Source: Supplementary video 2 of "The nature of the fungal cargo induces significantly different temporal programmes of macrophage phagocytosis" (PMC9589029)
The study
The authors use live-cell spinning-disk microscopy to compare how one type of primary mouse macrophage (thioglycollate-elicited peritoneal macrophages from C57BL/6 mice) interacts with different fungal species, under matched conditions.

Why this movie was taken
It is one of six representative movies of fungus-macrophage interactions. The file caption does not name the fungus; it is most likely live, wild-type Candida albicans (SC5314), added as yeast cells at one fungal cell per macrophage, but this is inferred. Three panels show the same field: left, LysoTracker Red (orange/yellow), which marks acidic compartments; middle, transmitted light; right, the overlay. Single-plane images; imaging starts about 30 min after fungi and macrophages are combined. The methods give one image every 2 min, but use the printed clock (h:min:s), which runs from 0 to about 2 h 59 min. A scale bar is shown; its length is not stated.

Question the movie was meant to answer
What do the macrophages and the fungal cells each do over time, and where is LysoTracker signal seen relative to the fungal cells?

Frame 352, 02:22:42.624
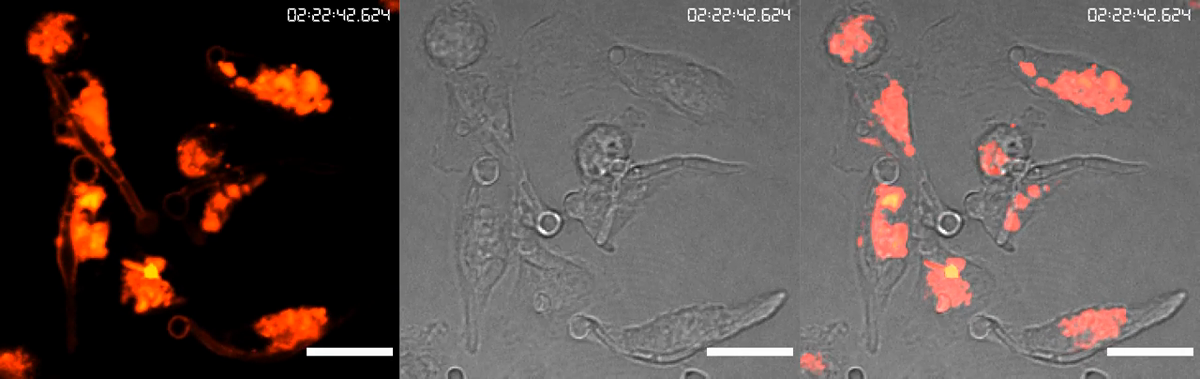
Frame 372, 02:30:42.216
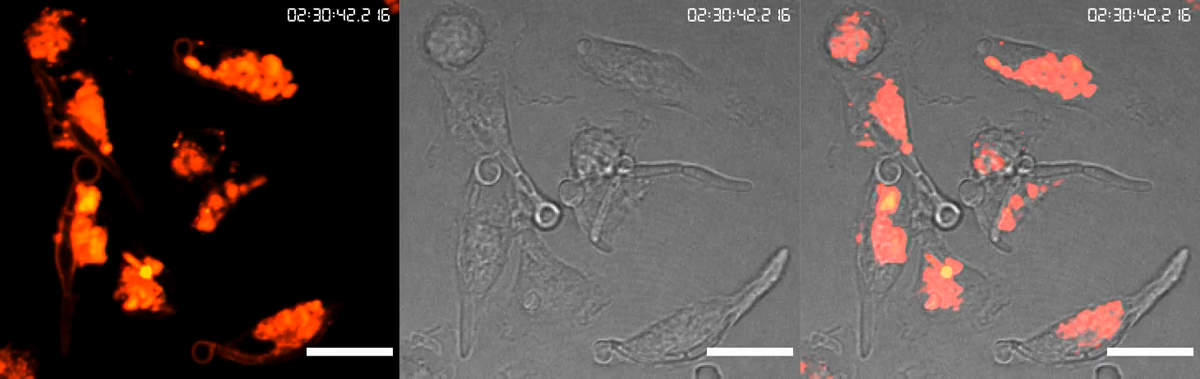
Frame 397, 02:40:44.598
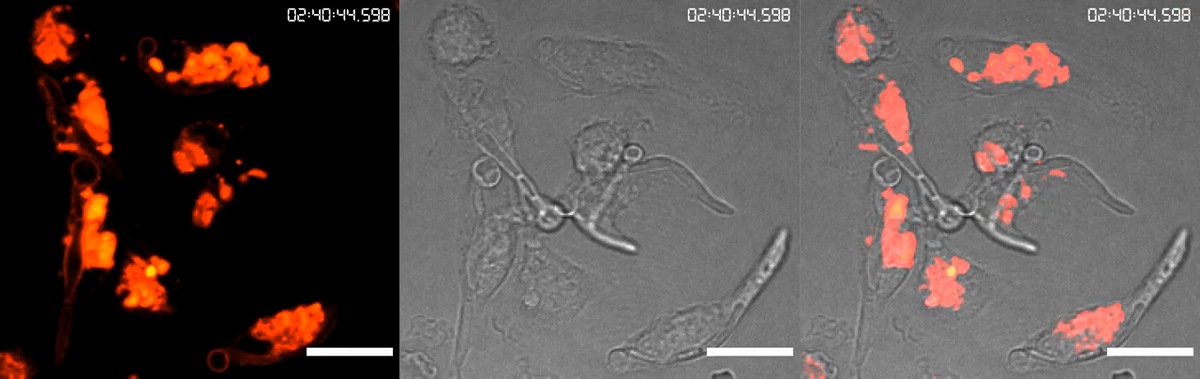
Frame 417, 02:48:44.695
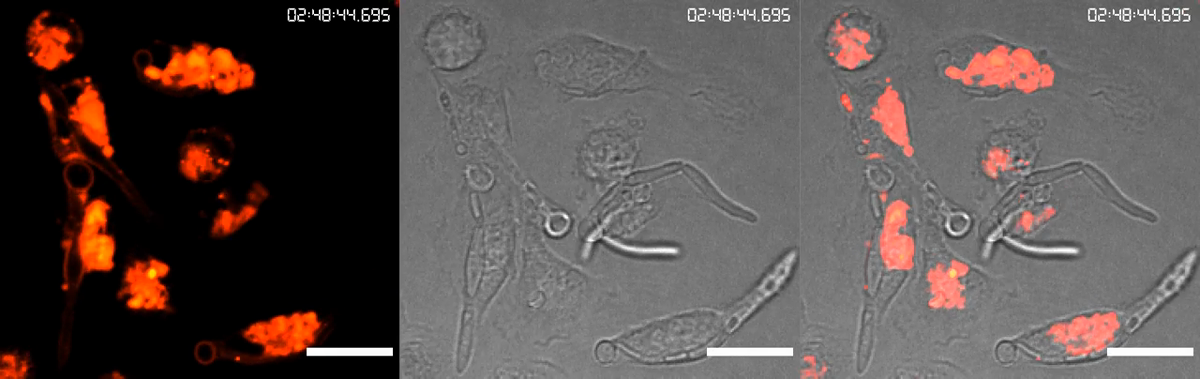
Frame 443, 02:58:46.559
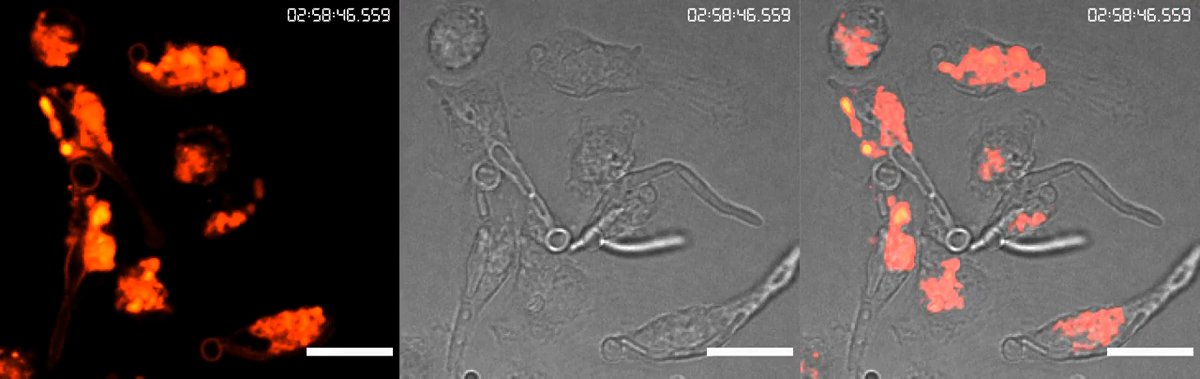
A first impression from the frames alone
One macrophage loses its acidic fungal outlines selectively and for a long time late in the movie. Seen: LysoTracker followed this hypha to its tip at 2:22:42 and, per the notes, at 2:36:43. From about 2:38 to the end (about 20 min) no clear rim or sheath is visible, although the hypha is sharply outlined in transmitted light in several of these frames. Left and upper-right yeast rims remain visible in the same plane. Inference: earlier rim flicker was reasonably read as focal shift, but this longer, cell-specific loss after kinking and dragging also fits proton leak, phagosome rupture or neutralisation. Established: expanding hyphae can damage phagosomes. Focus remains a live alternative because the cell is thick and part of its load is tilted.

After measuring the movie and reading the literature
A fungus's acid outline vanishes; defocus not excluded
Late in the movie one macrophage stops showing an acid-dye outline around its swallowed fungal filament for about 20 minutes, but the same outline had vanished for almost as long earlier and come back, so a shift of the imaging plane is slightly more likely than a burst compartment and this movie cannot decide.

The tests that would decide this case, a z-stack, a ratiometric pH probe or a leak marker, cannot be run on this file. What follows separates what is seen from what is inferred, for one macrophage in one movie.

Seen: a thin LysoTracker line follows the hypha up to 2:36:43 (25 units at f388) and is absent at 11 of 11 later time points; stretching the darkest display values reveals nothing. The large yeast rim goes with it. The macrophage's lysosomes stay bright, so the dye has not run out.

Two features made this look biological, and both are weaker than first read. First, selectivity. Of three fungal outlines in other macrophages, two persist, but the adjacent one falls from 35 to 3 and then near 0 at the same 2-minute step, and recovers in part from f428. Second, duration. The same rim and hypha were missing for nine time points earlier (f195-235) and returned. The late run is the longest, about 1% likely under the earlier flicker, and its end is unseen.

The argument from a sharp transmitted-light outline does not hold. Images at f334, f339 and f344 are closely alike (r about 0.8) while the sheath goes from absent to present to absent. The sheath is dim against a clipped background, and from f398 a second, defocused hypha appears and the load shifts, which could keep it out of plane.

I then tested whether target visibility follows a field-wide plane change. Only 2 of 10 other regions covaried at nominal p=0.03, one in each direction, and none survives correction. That does not establish focus as the cause. Also against focus, the neighbouring hypha comes back and this one does not, and the smaller yeast, fairly sharp late, has no rim.

I therefore put defocus or tilt at about 55% and real acid loss at about 35%: the cause cannot be told. Earlier flicker may itself include true pH flashes.

The source paper scores when halos first appear; no later loss is shown in the text read or in Figures 1, 3, 4, 6-10. If the loss were real, it would fit published work in which hypha-bearing phagosomes flash and then rupture for good (PMC6134096). The other five movies, four frames each, show no long internal hyphae and so cannot test it. Either way the finding is of low interest: most likely an imaging-plane effect, though unproven, otherwise an instance of a known event. Of the categories offered I choose 'artefact' as the more likely one, not as a proven one.

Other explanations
(a) Lasting loss of acidity by rupture or proton leak, about 35%, alone or with defocus. For: large rim and hypha vanish together and do not return in 11 of 11 points; growth, kinking and timing fit published rupture; points listed against defocus. Against: an earlier similar loss reversed; onset coincides with a drop in an adjacent macrophage; transmitted light does not certify the LysoTracker plane. Needed tests: leak dye, galectin-3, ratiometric pH, z-stack; none available.
(b) Reversible pH flashes (as in PMC6134096) behind the earlier flicker: possible, about 20% as a contributor, not exclusive of the others. For: the two phagosomes are sometimes visible separately (small ring only at f195-205, large only at f245), and most other regions do not co-vary. Against: different heights give the same alternation; flashes were sampled every 5 s there, and 2-min sampling here cannot resolve them.
(c) Bleaching or dye loss: below 5%; lysosomes and two other rims stay bright.
(d) Duplicate frames are real (90 unique of 446) but do not create the absence.

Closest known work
Nearest: PMC6134096 (Westman 2018, mBio; opened by keyword): hyphal growth in RAW macrophages causes transient proton-leak 'flashes', then irreversible rupture with sustained alkalinization and loss of sulforhodamine B, without macrophage lysis. Same: intermittent signal, then lasting loss round a growing hypha. Differs: ratiometric pH and a leak dye, RAW cells, many phagosomes; here one primary macrophage, LysoTracker, one plane. Left as new if the loss were real: only the cell type and a possible trigger by a second hypha or dragging, both untested.
PMC10581180 (opened by keyword): loss of phagosome integrity reduces hyphal folding; no comparable single-cell LysoTracker course in the passages read.
PMC11482207 (opened): same macrophage type and dye, 3D movies; one C. albicans cell grows in a LysoTracker-positive compartment for a whole sequence; dye entering fungal compartments marks fungal death. No halo loss in the parts read.
PMC6199499 and PMC3953444 (abstracts only): commentary on rupture, and neutralization by ammonia.

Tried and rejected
Field-wide covariation test: 2 of 10 regions nominal, 0 of 10 after correction; whole-field dim area did not track the sheath. Spearman of sheath with the diagonal yeast end was not significant (0.38, p=0.06; 0.33, p=0.26 before loss), nor with the lower-left hypha (0.16, p=0.45) or bottom distal tip (-0.04, p=0.86). A post hoc Mann-Whitney on the diagonal area gave p=0.006 (7 against 7 points) but ignores autocorrelation and the choice of region; the circular-shift p of 0.03 is preferred. Automatic ring detection of the target rims locked onto lysosomes, so they were scored by eye, unblinded. Target lysosome area was dropped because segmentation merged objects at f428 and f433.

